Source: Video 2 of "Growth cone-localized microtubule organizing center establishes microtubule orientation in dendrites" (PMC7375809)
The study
The authors ask how microtubules acquire their orientation in dendrites as these first grow out. Most of the work follows the PVD sensory neuron of living C. elegans; this movie is from Drosophila.

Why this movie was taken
To look at microtubule growth in a developing dendrite of a second species. It shows a vpda neuron, a class I sensory neuron, in a stage-15 Drosophila embryo (Rluv3-Gal4, UAS-EB1::GFP) early in dendrite outgrowth. EB1::GFP, shown in grey, marks the plus ends of growing microtubules, seen as moving spots (comets); the direction of a comet is the direction of growth. Single panel. The authors drew a white outline around the cell and labelled the soma, dendrite 1 (left) and dendrite 2 (right); their arrows mark a region of interest in each dendrite. Confocal imaging, three z-sections 0.6 µm apart, one time point every 2.4 s for about 4 min; the printed clock runs from 0.0 to 237.6 s. The scale bar length is not stated for this movie.

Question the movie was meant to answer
Where in the cell do EB1 comets appear, and in which direction do they travel in each dendrite?

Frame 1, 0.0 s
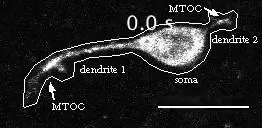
This embryonic class I sensory neuron is building its first dendrites, and each must fill with microtubules of a particular polarity. EB1 binds the growing plus ends of microtubules, so an EB1::GFP comet reports where a microtubule is polymerising and which way it points: a comet running toward the soma belongs to a minus-end-out microtubule, one running to the tip to a plus-end-out one. In mature Drosophila dendrites minus-end-out microtubules predominate, whereas axons are plus-end-out. The movie asks how this arises during outgrowth: do microtubules enter from the soma, or start at a site within the dendrite, as the authors' MTOC (microtubule-organizing centre) labels propose?

At this moment the neuron has one long dendrite and one short stub. EB1 fills the soma cytoplasm around a dimmer central region, probably the nucleus; this abundant pool would hide individual comets there. In dendrite 1, EB1 is most concentrated well away from the soma, beside a short side projection, with a thinner, uneven streak back to the soma and little signal toward the tip. Dendrite 2 holds a small elongated cluster. These enrichments fit many growing plus ends near both marked sites, but locally thicker cytoplasm could contribute, and one frame cannot reveal direction.

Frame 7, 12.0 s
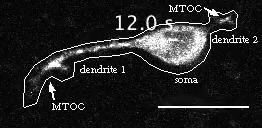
The neuron is polymerising microtubules toward the soma along the shaft of dendrite 1, which makes these minus-end-out. The uneven EB1 streak has resolved into discrete comets that keep moving the same way from one time point to the next. One in the shaft near the soma closes much of its remaining distance to the soma mouth between about 5 and 12 s, without yet reaching it. Another advances from just somaward of the marked site into the midshaft, and from about 7 s a third sets out from the site's soma-facing edge.

The marked site stays EB1-rich as comets leave it. Plus ends are therefore probably being replenished there, by local nucleation or by regrowth of existing microtubules; EB1 alone cannot separate the two. By 12 s EB1 also extends further into the side projection, while the distal tip stays dim.

Inside the soma, a linear EB1 streak extends from the dendrite 1 side across the dim, probably nuclear, region, consistent with growth away from that dendrite. EB1 in dendrite 2 rearranges without a readable direction.

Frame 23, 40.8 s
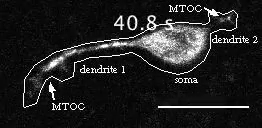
Dendrite 1 keeps sending growing plus ends into the soma, further evidence for minus-end-out microtubules. Between about 17 and 26 s, an EB1 comet at the mouth of the soma moves inward and merges with the bright cytoplasmic pool, where its end can no longer be followed. By 36 s the neck has dimmed while more comets remain in the shaft behind it, so growth arrives in bursts rather than as a steady stream.

The marked site remains EB1-rich throughout. By 40.8 s its signal stretches along the shaft toward the soma, probably as new comets leave, while the midshaft beyond has thinned and the side projection has faded. This persistence favours repeated local initiation or regrowth over a single cohort of comets passing through.

In dendrite 2, EB1 dims around 26–36 s, then a small spot reappears toward the tip; its direction is still unresolved. The streak noted in the soma at 12 s is gone by about 17 s, too brief to support a growth direction.

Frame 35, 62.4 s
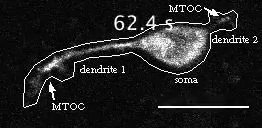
Dendrite 1 delivers another microtubule plus end to the soma. Its EB1 comet was already in the outer half of the shaft at the start of this interval; it advances steadily, reaches the mouth by about 50 s and is continuous with the soma cytoplasm by 52.8 s. That track makes this a minus-end-out microtubule. EB1 then persists in the shaft near the soma, brightening in the neck at 57.6 s, but none of it advances clearly by 62.4 s, so delivery pauses.

A spot just somaward of the marked site holds its place from about 48 to 55 s and fades. This fits a paused plus end better than a departing one. The marked site remains bright after the shaft beyond it dims and evens out, which again suggests replenishment on site. EB1 also returns weakly to the side projection, while the distal tip stays weak.

Within the soma, an EB1 streak appears beside the dim, probably nuclear, region at 55.2 s and extends away from its upper end through 62.4 s. This may be a plus end deflected around the nucleus, although its link to a comet from dendrite 1 cannot be traced. Dendrite 2 dims and partly recovers without a readable direction.

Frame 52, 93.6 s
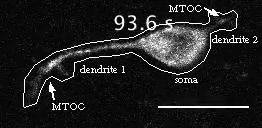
Dendrite 1 completes one microtubule delivery to the soma and launches the next from the marked site. An EB1 comet in the shaft near the soma advances from about 67 s, is brightest at 72 s and runs into the soma by 79–82 s; the neck is dimmer by 88.8 s. Meanwhile EB1 draws out of the soma-facing side of the marked site at about 75 s as a separate comet, which has covered roughly the first third of the way to the soma by 93.6 s. A second comet, first distinct at about 88 s, runs just ahead of it. Both are minus-end-out, and one can be followed back to the site itself.

The marked site never empties as this comet leaves, which again favours local initiation or regrowth, though EB1 cannot tell these apart. A faint EB1 line persists in the side projection without a readable direction, and the distal tip stays dim, so little plus-end-out growth is detectable there.

In the soma, short-lived EB1 streaks and spots appear beside the probable nucleus, notably at 74.4 and 84.0 s, but cannot be traced to dendrite 1. Dendrite 2 retains a weak cluster; at 93.6 s it trails toward the soma, which hints at somaward growth without establishing it.

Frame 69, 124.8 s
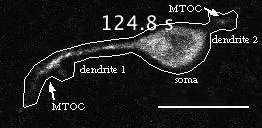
Dendrite 1 extends the microtubules launched in the previous interval while a further round starts at the marked site. The two comets in the inner shaft converge near midshaft at about 105 s. One bright comet emerges from that crossing and lies well past the middle by 124.8 s, so this plus end most likely began at the marked site; the dim stretch at 108–118 s leaves its exact identity open.

At the site, EB1 gathers into a compact focus at 103–108 s. From about 110 s a comet draws out of its soma-facing side and creeps somaward, forming the long streak seen at 124.8 s. This gather-and-extend sequence fits plus ends starting and then leaving, by nucleation or regrowth. The distal tip remains dim, and EB1 in the side projection continues to fade.

A weak spot just outside the soma slips a short way tipward between about 100 and 113 s. This could be a plus-end-out microtubule entering from the soma, but it is too short and faint to be sure. In the soma, an EB1-rich patch on the dendrite 1 side of the probable nucleus stays roughly in place from 100.8 to 110.4 s, then fades, as several crossing plus ends or a local cluster of growth might. Dendrite 2 brightens around its marked site at about 98 s, and its focus shifts slightly somaward by 110 s without leaving the stub.

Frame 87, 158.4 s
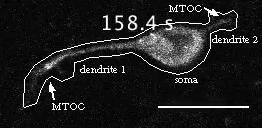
Both dendrites now grow microtubules toward the soma. In dendrite 1, the comet past midshaft at 124.8 s advances in steady steps, reaches the edge of the soma mouth and fades into it at about 146–149 s. Followed back to its probable departure at about 75 s, this plus end took a little over a minute to cover most of the shaft. By 153.6 s the shaft behind it is dim and even, so a lull follows. Shorter comets leave the soma-facing side of the marked site without getting far.

In dendrite 2, EB1 brightens at the marked site at 144–146 s. A spot then separates on the soma-facing side by 151 s and moves down the neck of the stub at 153.6 and 156.0 s, nearing the soma by 158.4 s. EB1 remains behind at the site. This is the first directed run in dendrite 2, from a minus-end-out microtubule starting at or near the site.

The marked site of dendrite 1 keeps a compact EB1 focus from about 139 to 158.4 s, slightly tipward of its place at 105 s while the soma stays still; the zone of initiation may have shifted. The side projection has lost most of its EB1, more than the general dimming of the cell explains, so microtubule growth there has largely ceased or the projection has thinned. EB1 spots along the soma margin at 158.4 s have no visible link to either dendrite.

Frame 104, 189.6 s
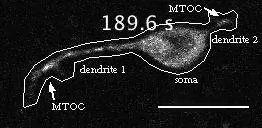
Dendrite 1 ends its lull with two comets that travel toward the soma. The first lies a short way somaward of the marked site at about 161 s and advances steadily to just past midshaft by 189.6 s. The second leaves the soma-facing side of the site at about 182 s and follows it. The marked site stays bright throughout, again consistent with local nucleation or regrowth.

EB1 also appears tipward of the marked site. From about 170 s a faint spot there moves somaward and merges with the site's tipward edge by 182 s, so a minus-end-out microtubule starts farther out and grows into the site. Initiation is therefore not confined to the labelled focus, and some of the EB1 that keeps the focus bright arrives from the tip side.

In dendrite 2, the comet that was nearing the soma reaches its edge by about 161–163 s, completing a somaward run. A compact EB1 focus is back at the marked site by 163.2 s, as expected if plus ends are replenished there; it then flickers and elongates without a second clear run. The soma-margin spots seen at 158.4 s fade without a traceable path.

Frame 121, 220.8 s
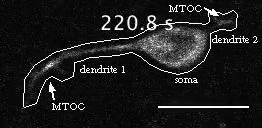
Dendrite 1 loses both of its growing microtubule ends before they reach the soma. The leading comet continues at a steady pace to about four-fifths of the way from the marked site, brightens at 211–214 s, then gains little ground and fades by 220.8 s. The comet behind it slows from about 197 s and disappears near 208 s, only a third of the way along. EB1 leaves an end that stops polymerising, so both fit a pause or catastrophe, though drift out of the imaged sections would look similar. Early plus ends therefore do not always cross the whole shaft. The shaft behind is now dim and even, marking another lull.

The marked site weakens around 206–211 s, then regains a compact focus by 216–220.8 s. A faint spot tipward of it drifts toward the tip between about 197 and 211 s. This may be a plus-end-out microtubule, but it is dim and irregular, and separate spots could look the same. The refilling of the site fits local nucleation or regrowth.

A bright spot at the soma margin at 194.4 s is gone by 201.6 s, without a path. Dendrite 2 flickers, with a brief compact focus at about 209 s, and then weakens to a line with no readable direction.

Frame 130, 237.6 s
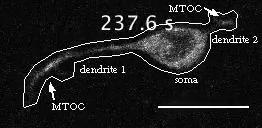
Dendrite 1 ends the movie with microtubules still polymerising around the marked site, but with sparse growth along the shaft. From about 225 s the compact EB1 focus splits, and its soma-facing part creeps toward the soma by 233–235 s, the start of another somaward departure. EB1 also shows tipward of the site at 228.0 s, without a traceable direction. A faint midshaft comet shifts only slightly somaward over this interval and is nearly still at the end.

In the soma, a spot at the margin stays put from 232.8 to 235.2 s and then fades, so it is not a clear arrival from dendrite 1. Dendrite 2 has a brief spot toward its tip at 228.0 s, without a path.

Across about 4 min, every long comet track in dendrite 1 ran somaward, and one clear run in dendrite 2, at about 146–161 s, did the same. Both dendrites can therefore grow minus-end-out microtubules from at or near the marked sites. Nucleation and regrowth remain indistinguishable, and a few short, faint tipward shifts leave room for some plus-end-out growth.

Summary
This class I neuron builds its young dendrites with microtubules that grow back toward the soma, and their plus ends appear to be supplied from within the dendrite. EB1 marks polymerising plus ends, so somaward comets mean minus-end-out microtubules, the polarity that predominates in mature Drosophila dendrites. In dendrite 1, comets reached the soma mouth at about 26, 50, 80 and 148 s, with lulls between. The longest run probably began at the marked site at about 75 s and took a little over a minute to reach the mouth, passing another comet near midshaft at 105 s. Two later comets stopped short, at four-fifths and one-third of the way, probably by pause or catastrophe. In dendrite 2, one comet left the marked site after 146 s and reached the soma by about 161 s. Both sites stayed or became EB1-rich again after comets left, which fits local nucleation or regrowth; EB1 cannot separate these. The whole cell dimmed to about half, probably by bleaching, so weak late comets may be missed.

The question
The movie answers most of the question. In dendrite 1, comets appear at or near the marked site and along the shaft, and all the long tracks run somaward; departures from the site are clearest at about 75, 110 and 182 s. At 170–182 s one comet began tipward of the site and grew into it, so the site is not the only origin. In dendrite 2, comets appear around the marked site, and the one clear run, 146–161 s, is somaward; the rest of its activity has no firm direction. Three things stay open. Short, faint tipward shifts outside the soma (100–113 s) and beyond the site (197–211 s) may be plus-end-out microtubules. Comets in the soma are largely hidden by cytoplasmic EB1. One cell also cannot give a population value: an earlier EB1 study of Drosophila sensory neurons found only 40–50% minus-end-out microtubules in early embryonic dendrites [PMC3570434], so this strong somaward bias may depend on the cell, its stage or the part of the dendrite imaged.

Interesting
1. Dendrite 1 delivers plus ends to the soma at uneven intervals, and some stop on the way. The site may release them in rounds, or a few comets may cluster by chance while others undergo catastrophe. Confidence is moderate that output is uneven, low that it is regulated. Faster imaging of many cells could test departure intervals against random timing.

2. The EB1 focus of dendrite 1 sits slightly farther tipward from about 139 s, and a comet enters it from the tip side at 170–182 s. The source may move or broaden as the dendrite grows, or a second source may lie nearer the tip. Confidence is moderate for the shift, low for its cause. EB1 imaged with γ-tubulin or an endosome marker would help, because new comets arise from Rab5 endosomes in older Drosophila dendrites [PMC7067398]; acute γ-tubulin loss would test nucleation against regrowth.

3. The side projection beside the marked site holds EB1 early, most clearly at 12–14 s, then loses nearly all of it by about 140 s, far more than the soma dims. A nascent branch may be failing as microtubules stop entering, or it may thin or leave the imaged sections. Confidence is moderate that EB1 is lost, low for the cause. A membrane marker with EB1 could show whether microtubule loss precedes retraction.

